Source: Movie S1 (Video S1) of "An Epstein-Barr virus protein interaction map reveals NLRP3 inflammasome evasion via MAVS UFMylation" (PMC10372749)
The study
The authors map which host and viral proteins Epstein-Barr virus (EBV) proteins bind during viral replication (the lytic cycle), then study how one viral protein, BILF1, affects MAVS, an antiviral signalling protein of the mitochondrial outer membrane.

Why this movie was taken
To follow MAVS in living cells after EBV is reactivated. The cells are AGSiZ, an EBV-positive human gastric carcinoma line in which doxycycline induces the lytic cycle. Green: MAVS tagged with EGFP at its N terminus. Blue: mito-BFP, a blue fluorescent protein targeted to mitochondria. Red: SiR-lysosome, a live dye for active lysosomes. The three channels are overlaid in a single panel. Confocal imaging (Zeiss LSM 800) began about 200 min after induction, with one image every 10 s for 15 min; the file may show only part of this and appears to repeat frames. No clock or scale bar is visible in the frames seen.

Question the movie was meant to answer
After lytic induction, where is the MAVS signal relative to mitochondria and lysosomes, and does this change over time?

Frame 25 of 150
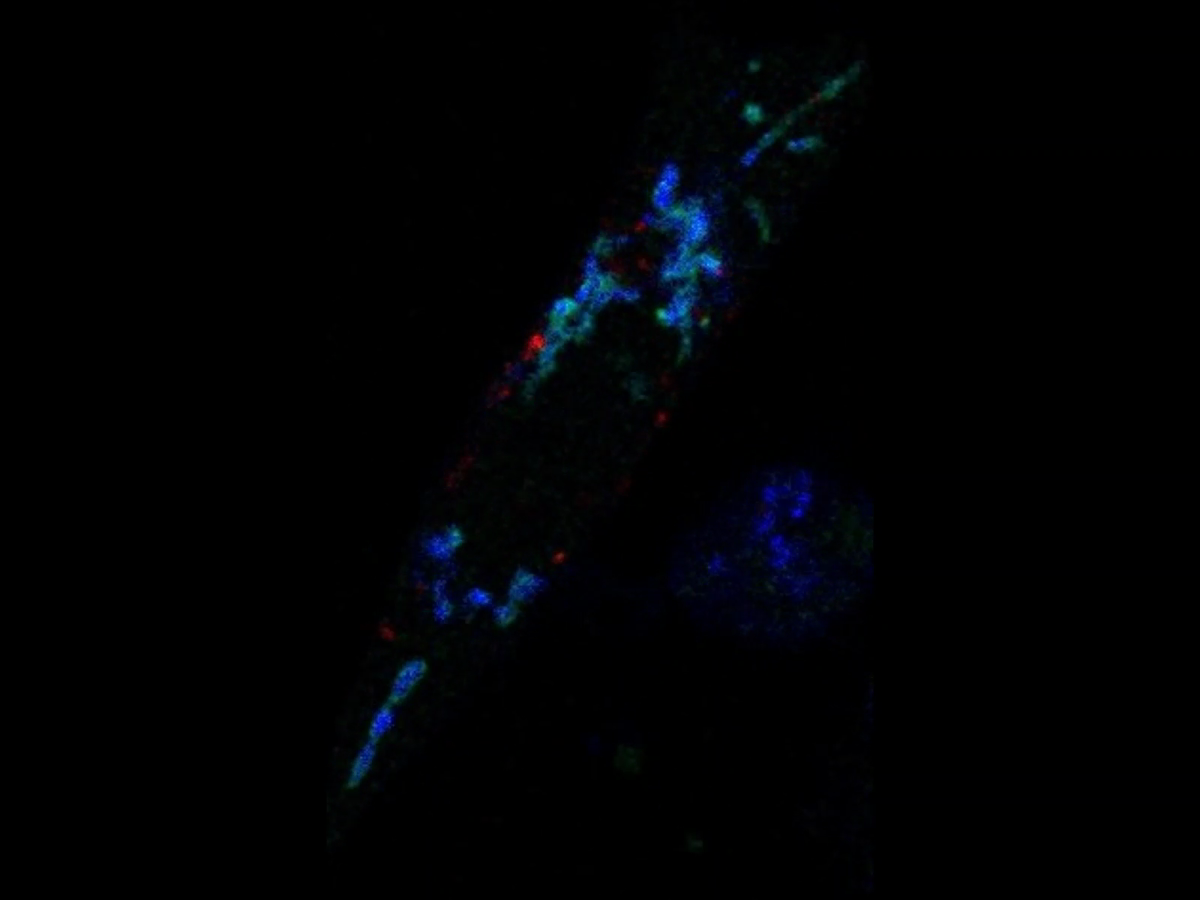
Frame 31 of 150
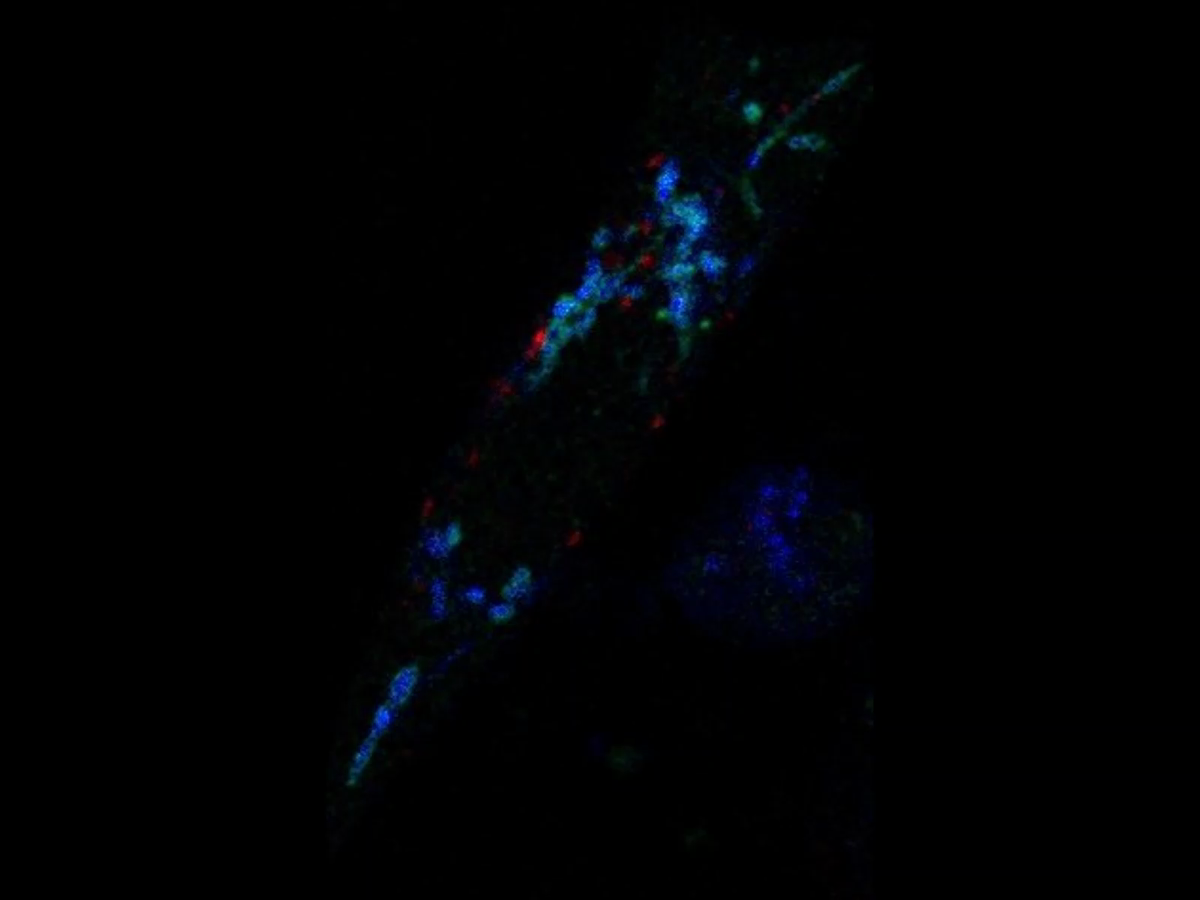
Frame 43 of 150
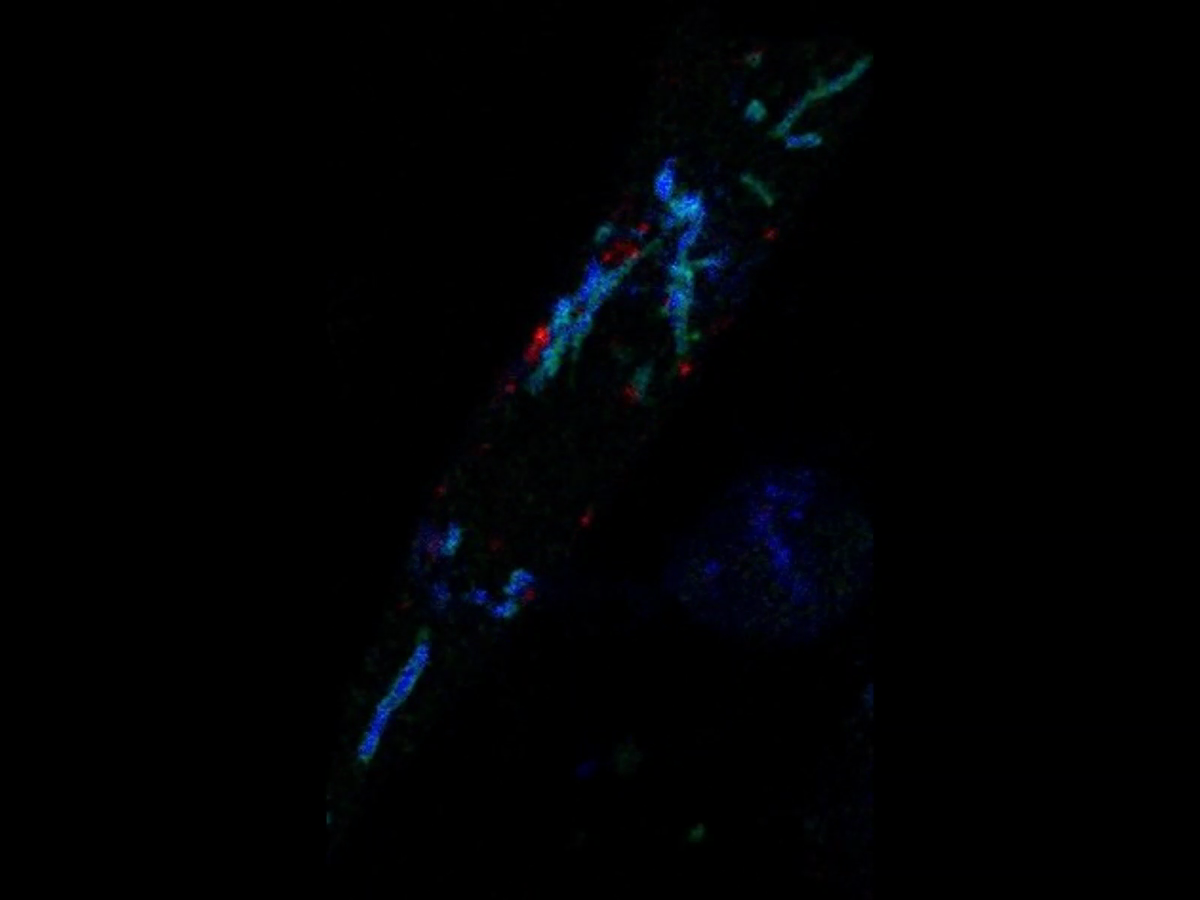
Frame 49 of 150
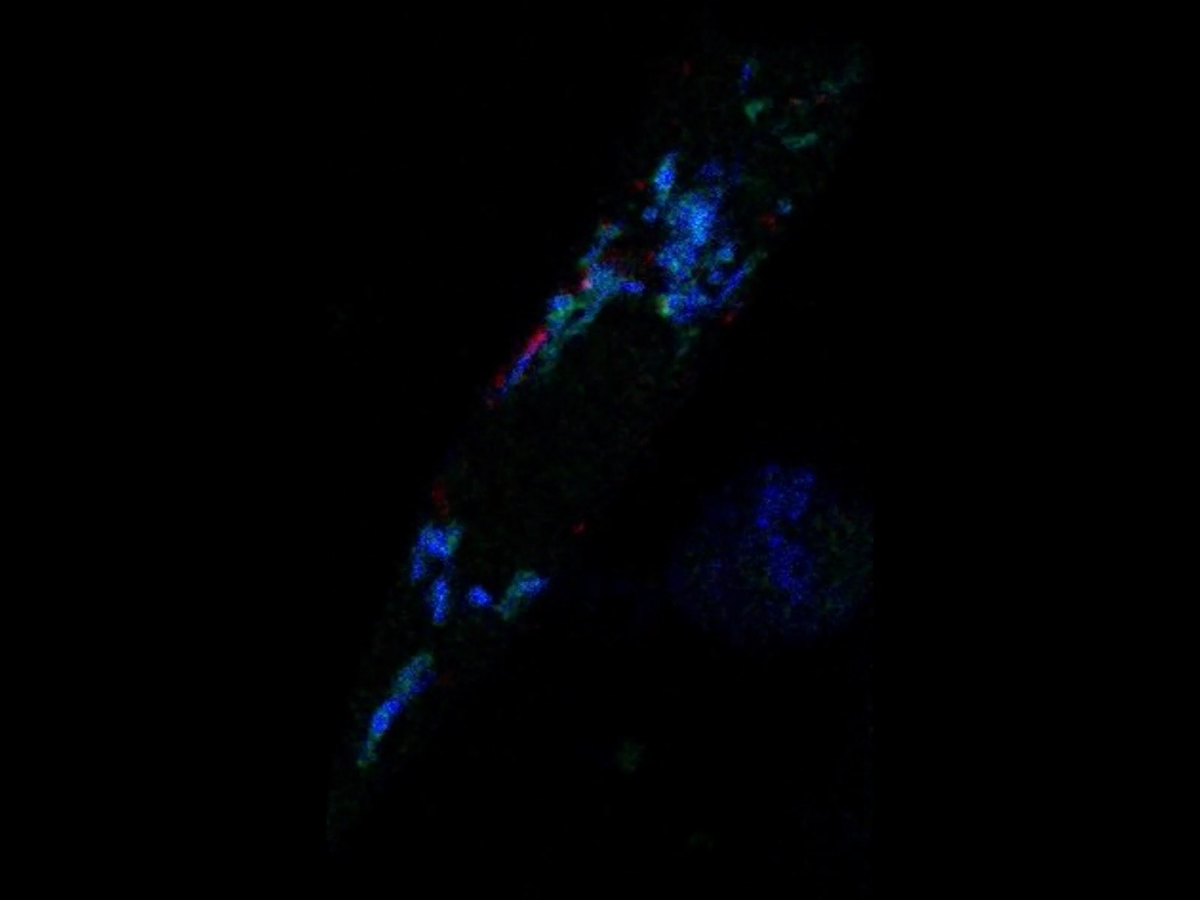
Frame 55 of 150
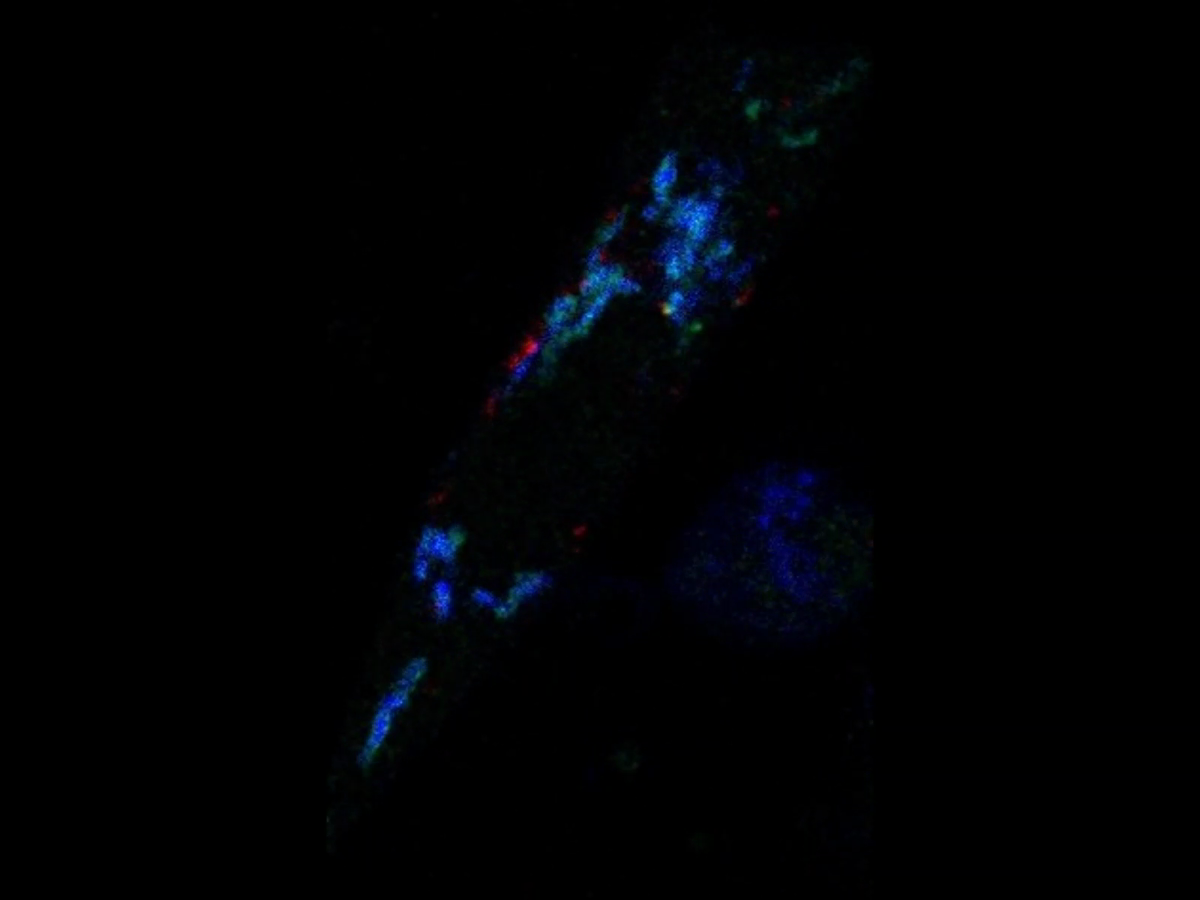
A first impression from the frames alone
A long-lived compact MAVS-rich, mito-BFP-poor body ends where lysosome signal appears. Seen: a compact MAVS spot with little mito-BFP stays in nearly one place from about frame 25 to 109, faint only around the focal shift. It dims as lysosome signal touches it at 109, and by 115 lysosome signal is there without MAVS. Only a dimmer, longer MAVS body shows there at 121. Known: MAVS is an outer-membrane protein that can also be peroxisomal, and EGFP dims in acid. Inference: this could be a mitochondrion-derived vesicle that waits a long time before lysosomal uptake. Capture might then be rate-limiting rather than budding. Budding and engulfment were not seen, and movement or defocus remain open.

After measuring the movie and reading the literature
Lingering MAVS spot; lysosomal ending not settled
In the one cell filmed, a small spot rich in the antiviral protein MAVS stays beside mitochondria for most of the movie and vanishes in one image as a weak lysosome signal appears there, but a broader MAVS patch is back nearby within one to four images, so a single optical plane cannot tell destruction from movement.

What cannot be tested comes first. This is one spot in one cell, in one optical plane, with no acid-stable tag, outer-membrane or peroxisome marker, and no uninduced or BILF1-knockout movie. Budding, detachment and uptake remain untested.

The waiting body is real. The file holds 25 distinct images, each shown six times. A compact MAVS-rich body appears in 16 of 16 distinct images from f19 to f109, at 21-53 times the noise, with a green/blue ratio of 1.3-2.2 where mitochondria have 0.4-0.5. It wanders by up to about two body widths and touches a mitochondrial tip at f85, so it may never have been free.

It vanishes in one image. Green dims from f91 to f109 and falls from 32 to 4 noise units at f115, while a red body closes from 7 px to overlap. But green is back at f121 and f127, and at f139 a MAVS-rich peak lies 5 px from the f97 position. That body is broader and dimmer than the spot at its height, and a separate MAVS-rich tail already lay there at f37. So the return may be the same body, or the tail.

The control tests disagree. A red object overlapped the spot at f25 without loss. Elsewhere in the cell, spot excluded, compact MAVS peaks were lost in 7 of 13 steps with red within 10 px and 7 of 50 without (p = 0.01). Within 4 px it was 3 of 6 and 11 of 57 (p = 0.12). An earlier looser test showed no difference. The excess favours lysosomal loss, but could reflect the crowded, moving region where lysosomes lie. Movement out of plane (about 50%) and uptake (about 40%) are close; I cannot choose firmly.

The source paper already presents this ending in Fig. 6E-F. Matched by eye, its panels are f97, f109, f121 and f145, which would skip f115 and f139 and leave the time step uncertain two-fold. Its fixed-cell evidence that induction creates MAVS puncta and MAVS-LAMP1 overlap (Figs. 4, 6A-C, S3D) is separate and untouched.

What is left as new is the dwell of one body. Controlled delivery of outer-membrane vesicles to lysosomes is known (PMC7265236). One dwell, with no proven detachment or uptake, does not show that capture is rate-limiting. Fast z-stacks with a tandem pH-sensitive MAVS tag, in induced, uninduced and BILF1-knockout cells, would decide.

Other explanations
1. Lysosomal uptake with loss of EGFP (about 40%, raised from my first estimate). For: z 32 to 4 as a red body moves from 7 px to 0 px; progressive dimming before; excess loss near red at 10 px for all three red thresholds (p = 0.01, 0.004 or lower as printed 0.00, and 0.04); MAVS-LAMP1 overlap after induction and MAVS fragments in purified lysosomes (Fig. 6A-D). The later green could be the separate tail, already present at f37. Against: one event; an overlap at f25 without loss; not significant at 4 px (p = 0.12-0.31); peaks in one cell are not independent, and those near red lie in the crowded moving region, so position may explain the excess.

2. Slow capture as rate-limiting (at most 10%, contained in rival 1). One dwell time, detachment unseen, budding rate unmeasured; contact with a mitochondrial tip at f85 speaks against detachment.

3. Peroxisomal MAVS, or an aggregate of over-expressed EGFP-MAVS: about 10% together as the object's identity if neither account above holds; no marker or control.

4. Noise or compression as the source of the spot: rejected (16 of 16 images). For the faint red on it: not excluded.

5. Bleaching: rejected as cause (mean green 1.70 to 1.55 over the movie, no step at f115).

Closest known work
Nearest: PMC10372749 (source, opened): the same spot and event, read as an MDV fusing with a lysosome. Left as new: only the dwell of one body and the later green.

PMC7265236 (passages opened): TOM20-positive, PDH-negative vesicles accumulate after Tollip or Parkin depletion; delivery to lysosomes is a controlled step after budding. Differs: perturbed cells, population counts, not MAVS or EBV.

PMC12242855 (passages opened): TOM20-positive vesicle numbers and LAMP1 overlap after PINK1 loss; Parkin loss impairs delivery. No single-vesicle dwell in the passages read.

PMC10998583 (passages opened): outer-membrane-only vesicles made by force-driven fission that recruit Parkin and later LC3B. Same kind of object, other trigger.

PMC8943179 (passages opened): live 3D-SIM with tandem eGFP-mCherry-OMP25, the type of control missing here.

PMC4970327 (syntaxin-17 and MDVs): tried, not in the open collection, unread. PMC9014249 and PMC4867596 (peroxisomal MAVS): search results only.

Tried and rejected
Withdrawn from my first version: that loss is no commoner with red contact. The looser test (7/25 v 9/54, p = 0.37) used a noisy red mask and included the spot. With a stricter mask and the spot left out, loss is commoner within 10 px (7/13 v 7/50, p = 0.01; 7/12 v 7/51; 5/10 v 9/53, p = 0.04) though not within 4 px (3/6 v 11/57, p = 0.12; 2/5 v 12/58, p = 0.31, twice). Six comparisons, not corrected, peaks not independent.

Also withdrawn: "several earlier contacts". Only f25 is an overlap; f61 and f91 are approaches to 14-15 px.

Discarded: a peak finder that missed visible spots. In a check the printed "G, B, R" contrasts are really R, G, B; only raw values and ratios are used. Bleaching and whole-field drift or refocus at f115 do not explain the loss.

